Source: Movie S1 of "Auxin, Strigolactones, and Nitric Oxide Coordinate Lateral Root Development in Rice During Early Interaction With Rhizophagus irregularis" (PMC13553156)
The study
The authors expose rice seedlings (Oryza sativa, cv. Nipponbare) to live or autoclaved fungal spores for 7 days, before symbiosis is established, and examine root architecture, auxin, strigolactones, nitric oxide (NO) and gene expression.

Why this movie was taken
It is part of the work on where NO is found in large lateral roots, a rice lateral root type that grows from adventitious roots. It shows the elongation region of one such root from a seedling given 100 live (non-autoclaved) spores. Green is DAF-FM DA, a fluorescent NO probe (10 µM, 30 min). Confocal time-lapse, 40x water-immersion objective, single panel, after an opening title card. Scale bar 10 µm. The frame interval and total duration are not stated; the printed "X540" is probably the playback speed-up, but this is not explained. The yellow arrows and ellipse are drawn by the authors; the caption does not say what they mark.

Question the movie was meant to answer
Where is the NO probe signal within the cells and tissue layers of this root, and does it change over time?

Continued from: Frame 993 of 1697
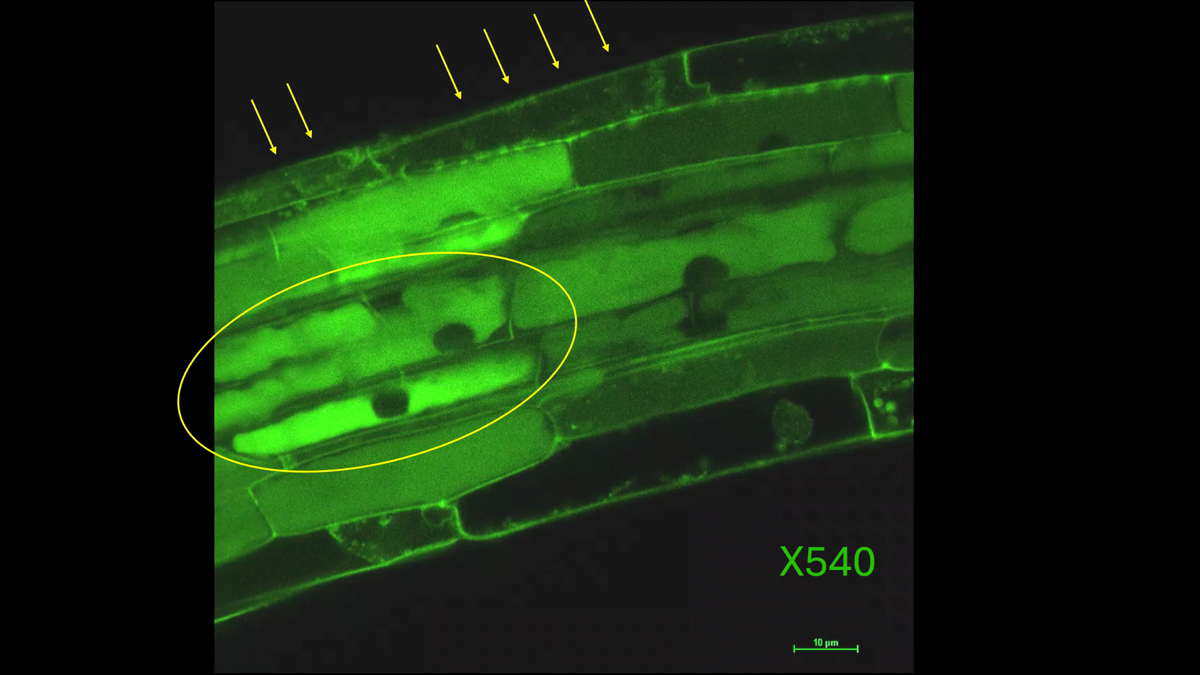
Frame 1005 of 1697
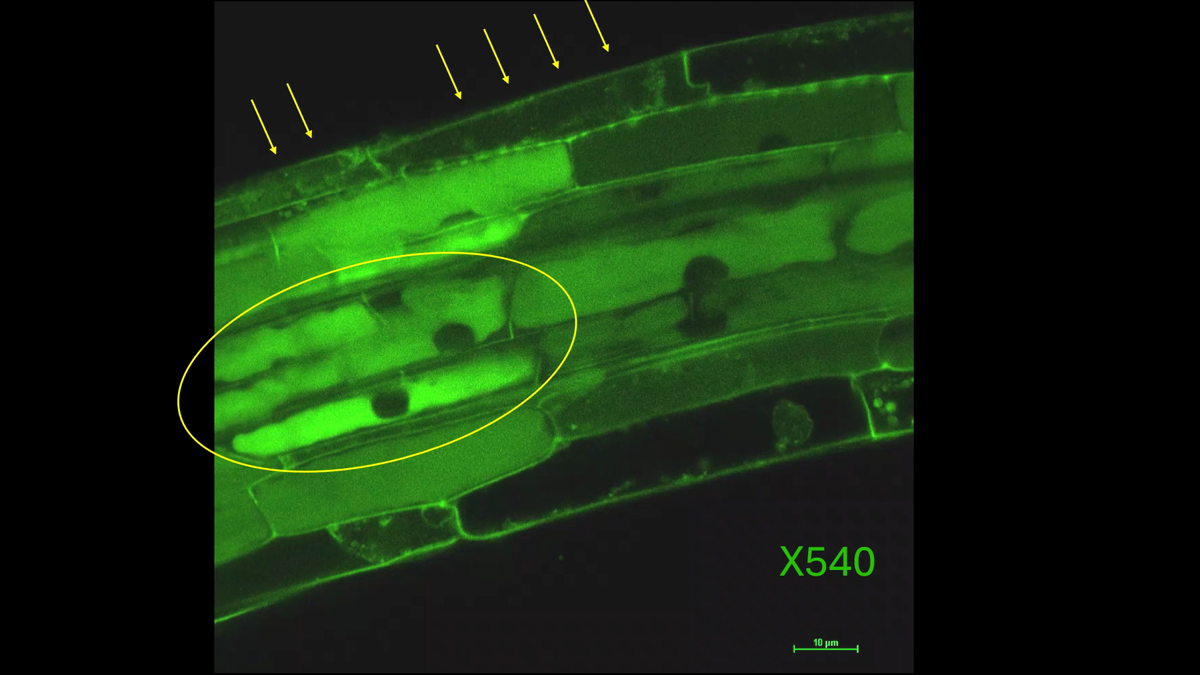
The root cells hold steady over this very short interval, in which the view is renewed only once, and no change in the probe signal stands out from a small brightness shift shared by the vacuoles. The brightest cell keeps both vacuolar lobes around its probable nucleus, with one lobe still tapering and slightly mottled at its far end. Neighbouring vacuoles keep their own levels, and the cytoplasm around the prominent nucleus keeps its outline.

A single step like this cannot show how fast the tonoplast is being reshaped, only that nothing large changed between two successive images. The stable contrast between cells again fits trapped dye product, although a steady low rate of NO production could go unnoticed here. The probable epidermis also keeps its peripheral specks and dark vacuoles, so nothing indicates transfer between layers.

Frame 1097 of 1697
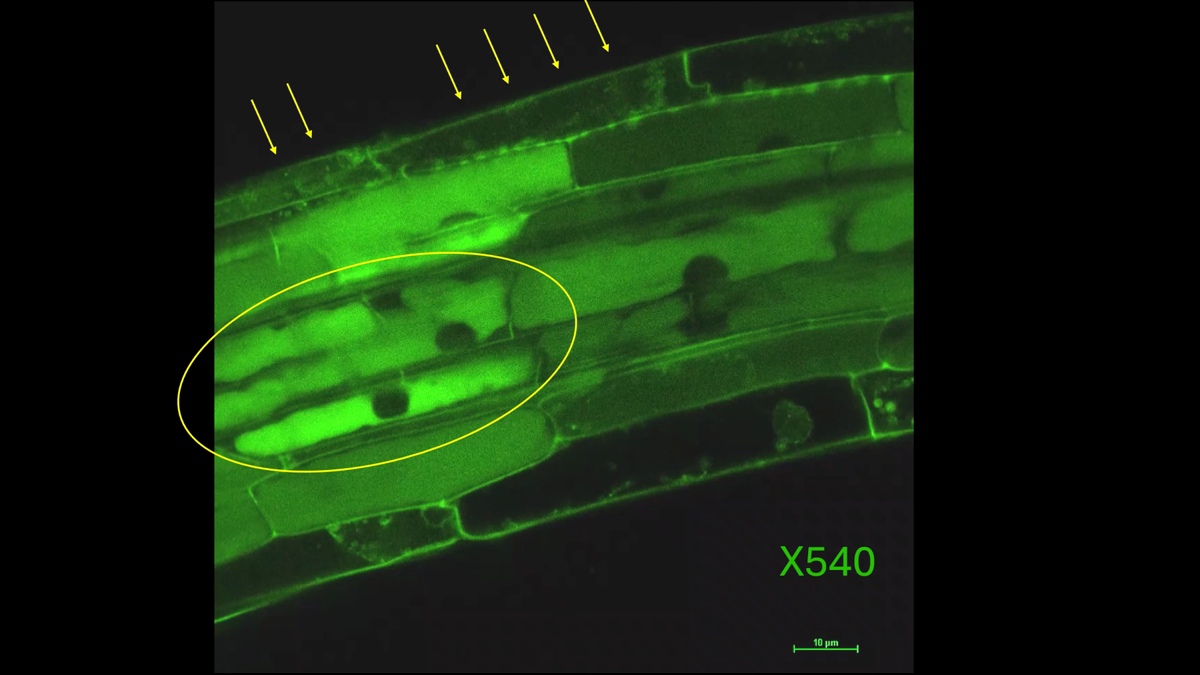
The inner cells keep their cytoplasm in place in one corner while one vacuole starts to withdraw from the plane. In the file next to the brightest cell, the dark wedge between a probable nucleus and the end wall, already established, persists and grows only slightly, and the nucleus edges about 0.2-0.3 µm closer to that wall. The walls themselves do not move, so cytoplasm indenting the tonoplast is more likely than cell growth. A slight focus drift may contribute, since a probable nucleus in a file nearer the surface becomes clearer.

In the brightest cell, the far end of the lobe near the end wall dims by about a tenth while its base keeps its level, and a small dark notch appears on its lower margin late in the interval. DAF-FM product does not readily revert, so the margin moving out of the plane or cytoplasm covering it explains this better than falling NO. Next to the prominent nucleus, cytoplasm along the neighbouring file's end wall changes shape slightly.

Beneath the arrows, the probable epidermal cell's granular cluster changes shape slightly, as carried organelles would, while signal stays in specks and periphery. The layer pattern therefore persists, with no evident wave of NO.

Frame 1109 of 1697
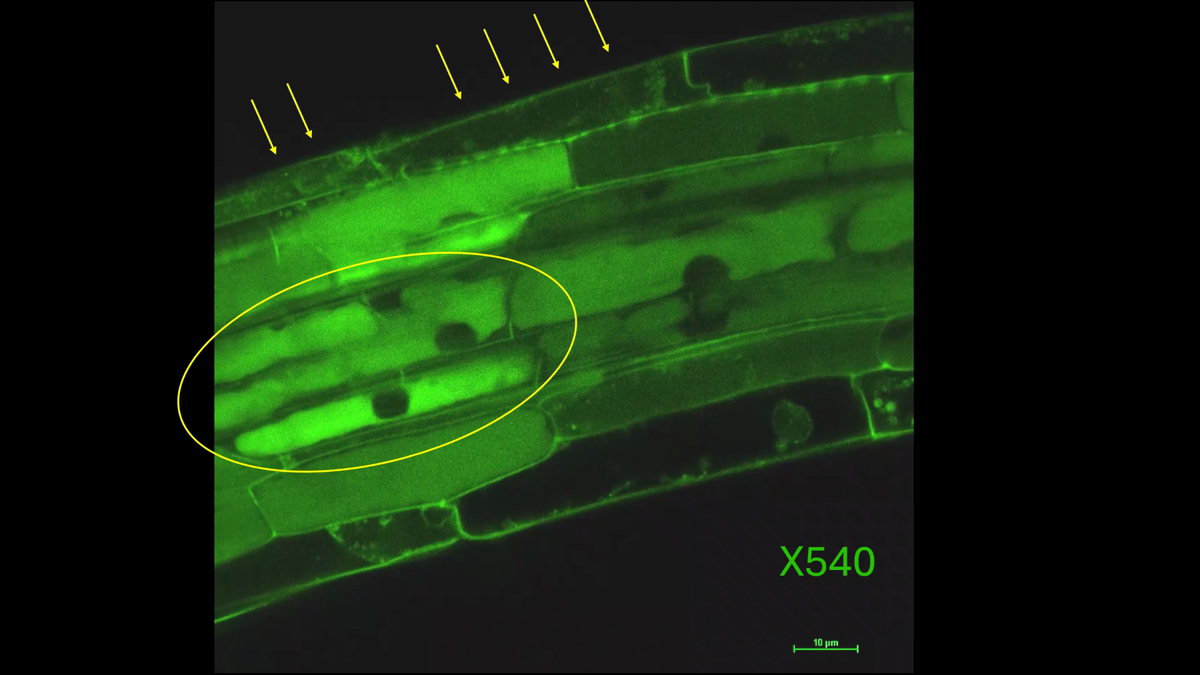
The root cells stay close to steady state over this short interval, with only slight reworking of the vacuole edge in the inner files. In the file next to the brightest cell, a small dark notch in the vacuole margin becomes a little clearer, probably cytoplasm pressing into the tonoplast. The wedge of cytoplasm beside that file's probable nucleus persists, so it lasts longer than flicker would. In the brightest cell, the far end of the uneven lobe becomes slightly more mottled, while the lobe across the probable nucleus stays uniformly bright. Thin cytoplasm crossing the optical plane would explain such a local change without any loss of NO product.

Vacuoles keep their different probe levels, and the probable epidermis keeps its peripheral specks. Retained dye product still accounts for this pattern, but an interval this short says little about slow NO production.

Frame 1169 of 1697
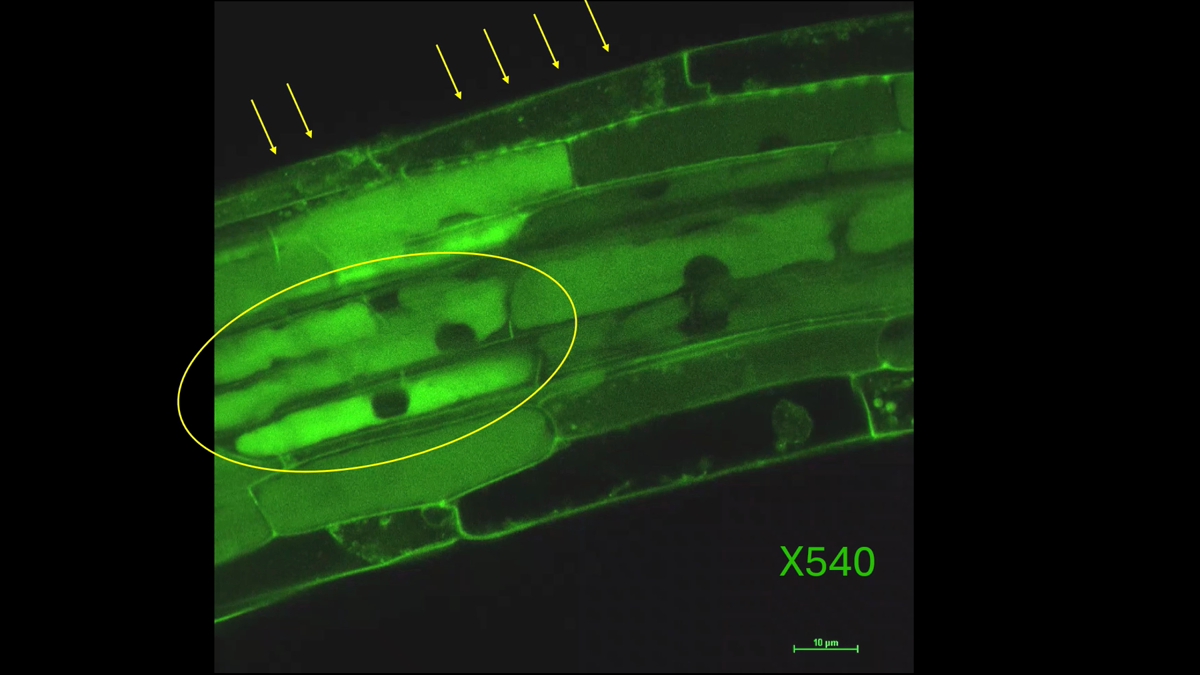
The brightest cell smooths out its uneven vacuolar lobe without giving up its probe. The mottling I noted at the lobe's far end, including a small bright patch cut off by dark material, fades early in the interval and leaves an even, tapering end that then holds. Thin cytoplasm or a tonoplast fold sliding out of the optical plane would do this. New NO would have to fill only the dark patches, so it is a poorer explanation. The lobe across the probable nucleus stays uniformly bright, and neighbouring vacuoles keep their own levels.

In the file alongside, the cytoplasmic wedge between probable nucleus and end wall persists, so it is one of the longer-lived cytoplasmic accumulations here.

Beneath the arrows, a few small specks become clearer in the probable epidermal cell, most likely organelles or vesicles brought into the plane by streaming. Walls and nuclei hold position, so elongation remains undetectable.

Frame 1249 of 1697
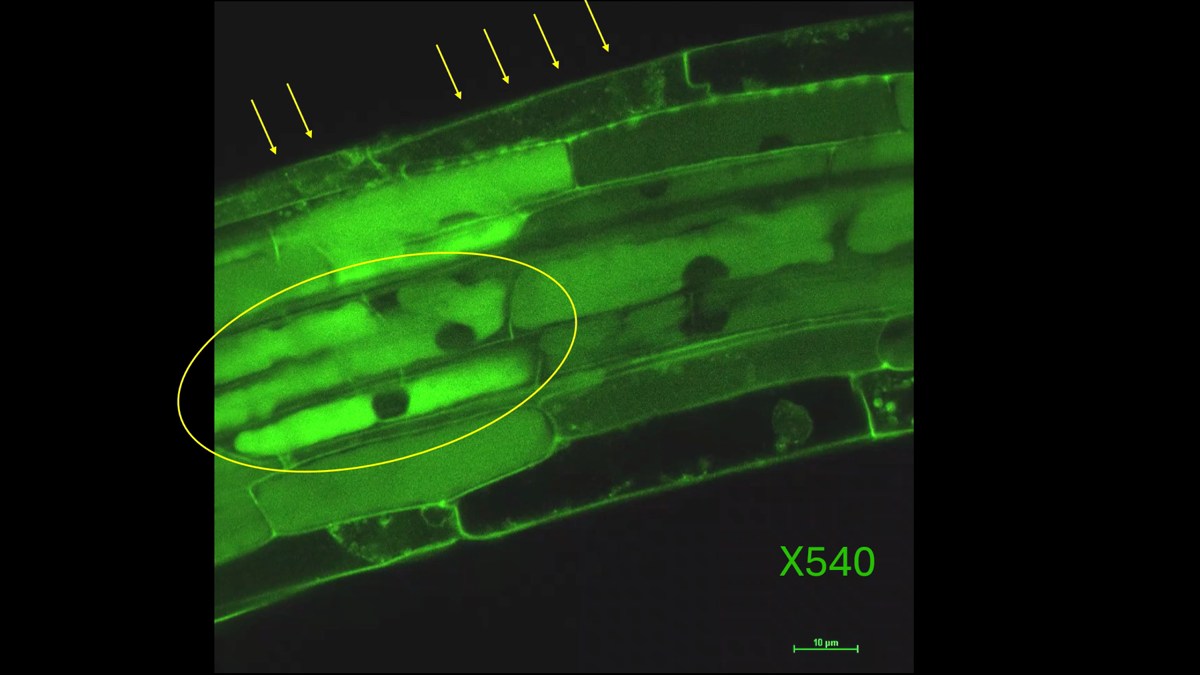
The inner cells go on folding and unfolding their tonoplasts around retained probe. In the file beside the brightest cell, the vacuole next to the dark cytoplasmic pocket gradually takes on a rounded, bulging outline, and a notch deepens in its upper edge near the end wall. The nucleus below hardly moves, so cytoplasm is probably gathering along that edge and indenting the vacuole, although a slightly different optical plane could also reveal the lobe.

In the brightest cell, the tapering lobe near the end wall becomes blunter and slightly forked at its tip late in the interval. Its tip brightens, but no more than the other vacuoles, nearly all of which gain roughly a tenth together, so this is a moving vacuole margin seen under a shared brightness shift rather than local new NO. The lobe across the probable nucleus keeps its place in the pattern.

In the probable epidermis, the bright speck beneath the arrows disappears early and other specks become less distinct, as expected of organelles leaving the plane. Walls hold position and neighbouring cells keep their contrast, so there is still no detectable elongation or spread of signal between layers.

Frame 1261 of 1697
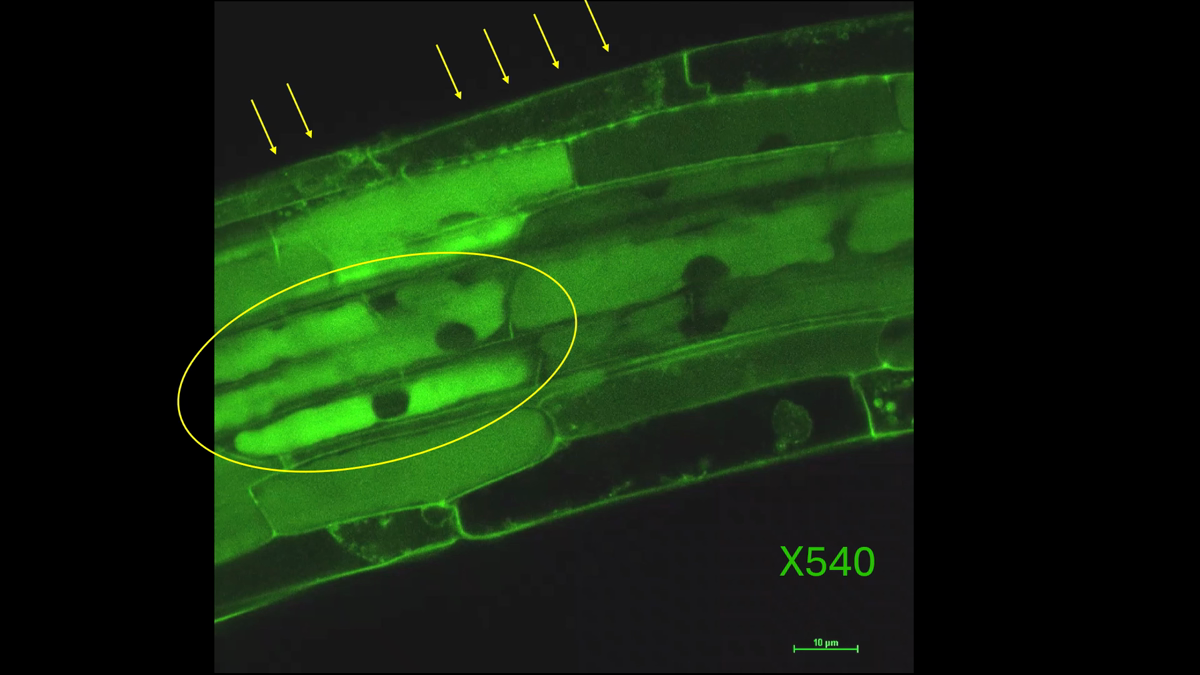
The root cells stay close to steady state over this very short interval, in which the view is renewed only once. In the file beside the brightest cell, the notch in the vacuole's upper edge near the end wall persists and the rounded lobe beside the dark pocket keeps its outline, so the cytoplasm probably gathered there remains in place. In the narrow bright compartment nearer the surface, a slight indentation may interrupt the signal; cytoplasm pressing into that thin vacuole could cause it, but the change is barely beyond flicker.

The brightest cell's lobe keeps a blunt far end. Nearly all vacuoles, bright and dim alike, fall by about 5-9% together in this one step. Bleaching is too gradual to do this, NO product does not readily revert, and the vacuoles had recently brightened together by a similar amount, so the illumination or detection probably changed. Differences between cells persist, and the probable epidermis keeps its peripheral specks, giving no sign of transfer between layers.

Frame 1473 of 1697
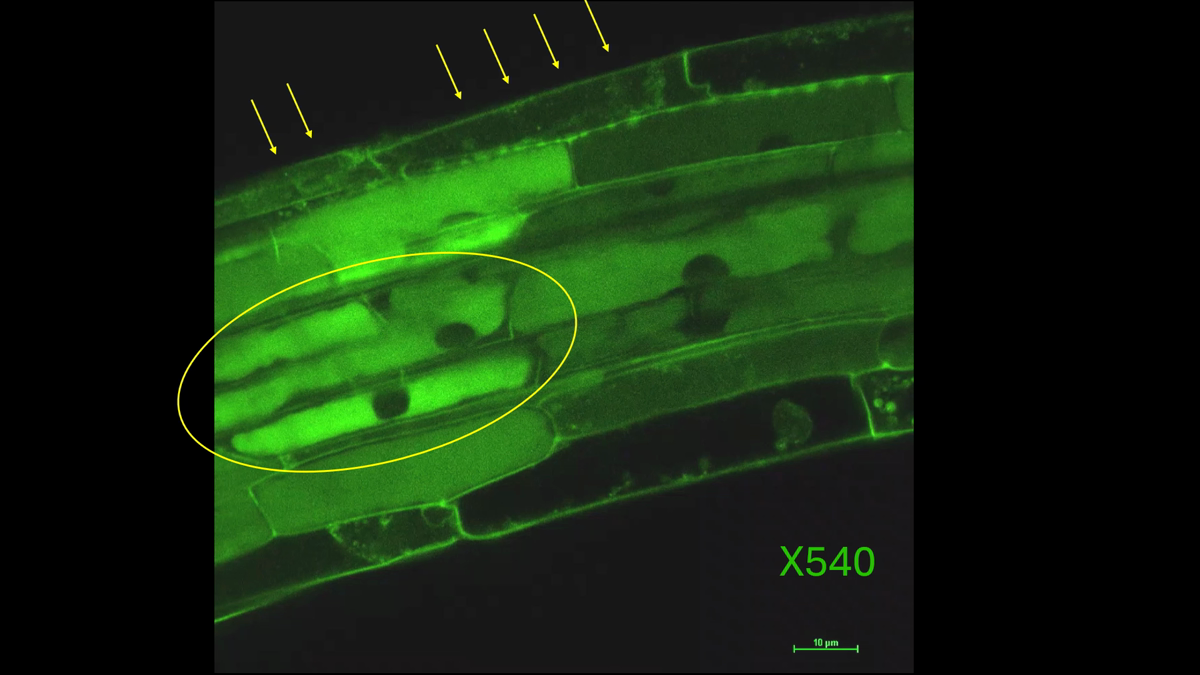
The inner cells slowly redraw their vacuole outlines. In the file beside the brightest cell, the dark pocket shrinks by about a quarter, the rounded lobe next to it loses its crisp edge, and the nearby probable nucleus looks flatter. In the brightest cell, the lobe tip away from the end wall becomes narrower and its margin wavier. Further along, in the file with the prominent nucleus, the dark gap between two vacuoles widens from about 3.7 to 4.4 µm. Cytoplasm pressing on a yielding tonoplast could produce each change, but the flatter nucleus and a clearer end wall elsewhere suggest that slight focus drift contributes.

The vacuoles do not change brightness in step. The brightest cell keeps its level, while the narrow compartment nearer the surface and the vacuole on the far side of the dark pocket each gain about 5%. A small addition of NO product could do this, but so could more of those vacuoles lying in the optical plane. Cytoplasm along the end wall beside the prominent nucleus is remodelled again. Vesicle-like bodies along the inner margins of probable epidermal cells on both flanks shift or become more distinct, consistent with streaming, while their vacuoles remain dark. Walls hold position, so elongation is still undetectable.

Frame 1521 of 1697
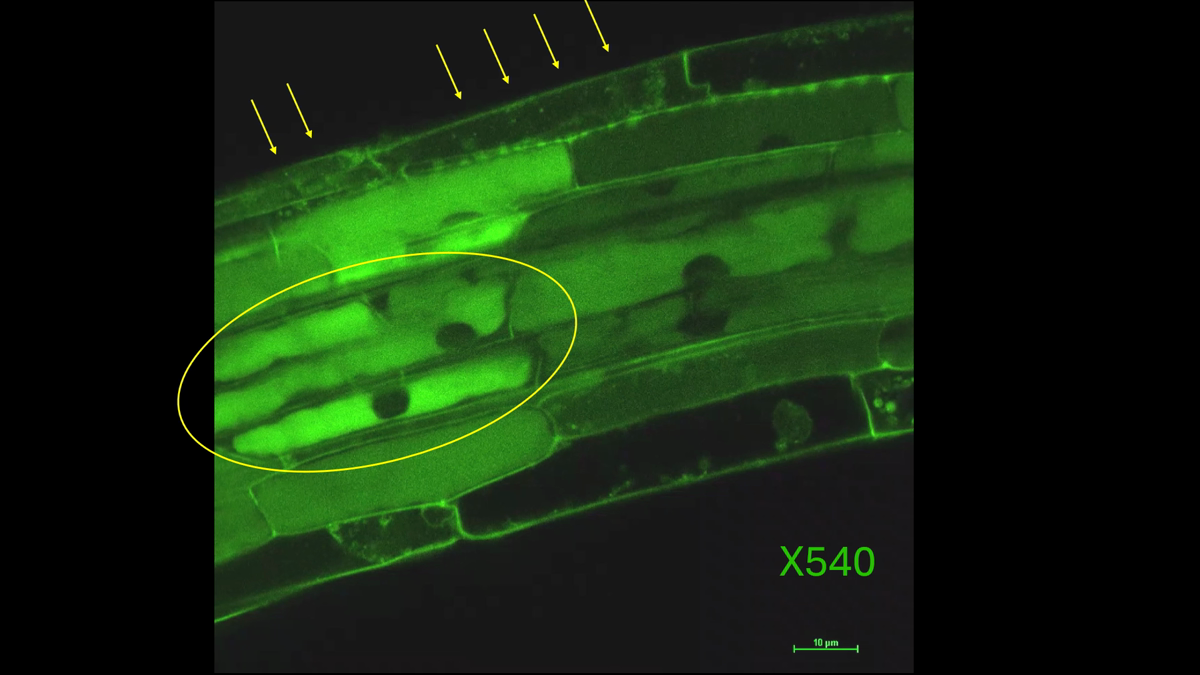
The inner cells have begun another round of tonoplast scalloping while each keeps its own level of probe. In the brightest cell, the lobe away from the end wall gradually takes on a beaded outline, and the vacuole margins in the neighbouring file also become more lobed. Near that file's end wall, a brighter block of vacuole becomes set off from the dimmer part. Cytoplasm folding the tonoplast, or a thin layer of it overlapping the dimmer part, would explain this without new NO. Because several margins change together, slight focus drift may contribute, although the brightest cell's nucleus keeps its outline.

A small dark spot near the other lobe's tip appears briefly and is gone again, perhaps a cytoplasmic body crossing the plane, but it is near the limit of what can be resolved.

Walls stay put, no neighbour gains signal, and the probable epidermis keeps dark vacuoles with peripheral specks, so the layer pattern is unchanged.

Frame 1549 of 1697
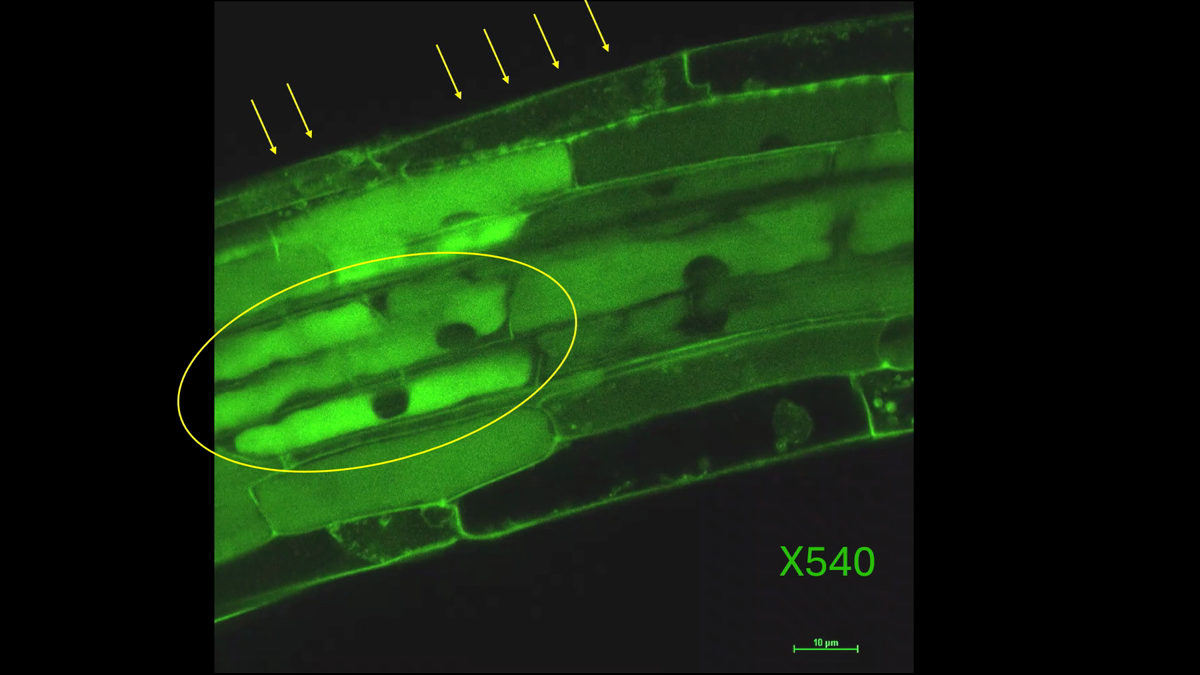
The inner cells relax part of the last round of tonoplast folding while each vacuole keeps its own level of probe. In the brightest cell, the beaded margin of the lobe away from the end wall becomes somewhat smoother and its tip stays rounded. In the neighbouring file, the brighter block near the end wall loses some of the sharpness of its inner boundary and blends slightly into the dimmer part. This softening supports a shifting tonoplast fold or thin overlapping cytoplasm, since a separate compartment with its own NO history should keep its edge. Further along the root, the dark cytoplasmic gap between two vacuoles stays open, about 4 µm wide, so these vacuoles are not joining.

The vacuoles, bright and dim, fall by about a tenth together for a single image and recover in the next, which points to detection or video encoding rather than NO. Nuclei and walls stay put, and the probable epidermis keeps its dark vacuoles and peripheral specks, so no signal visibly moves between layers.

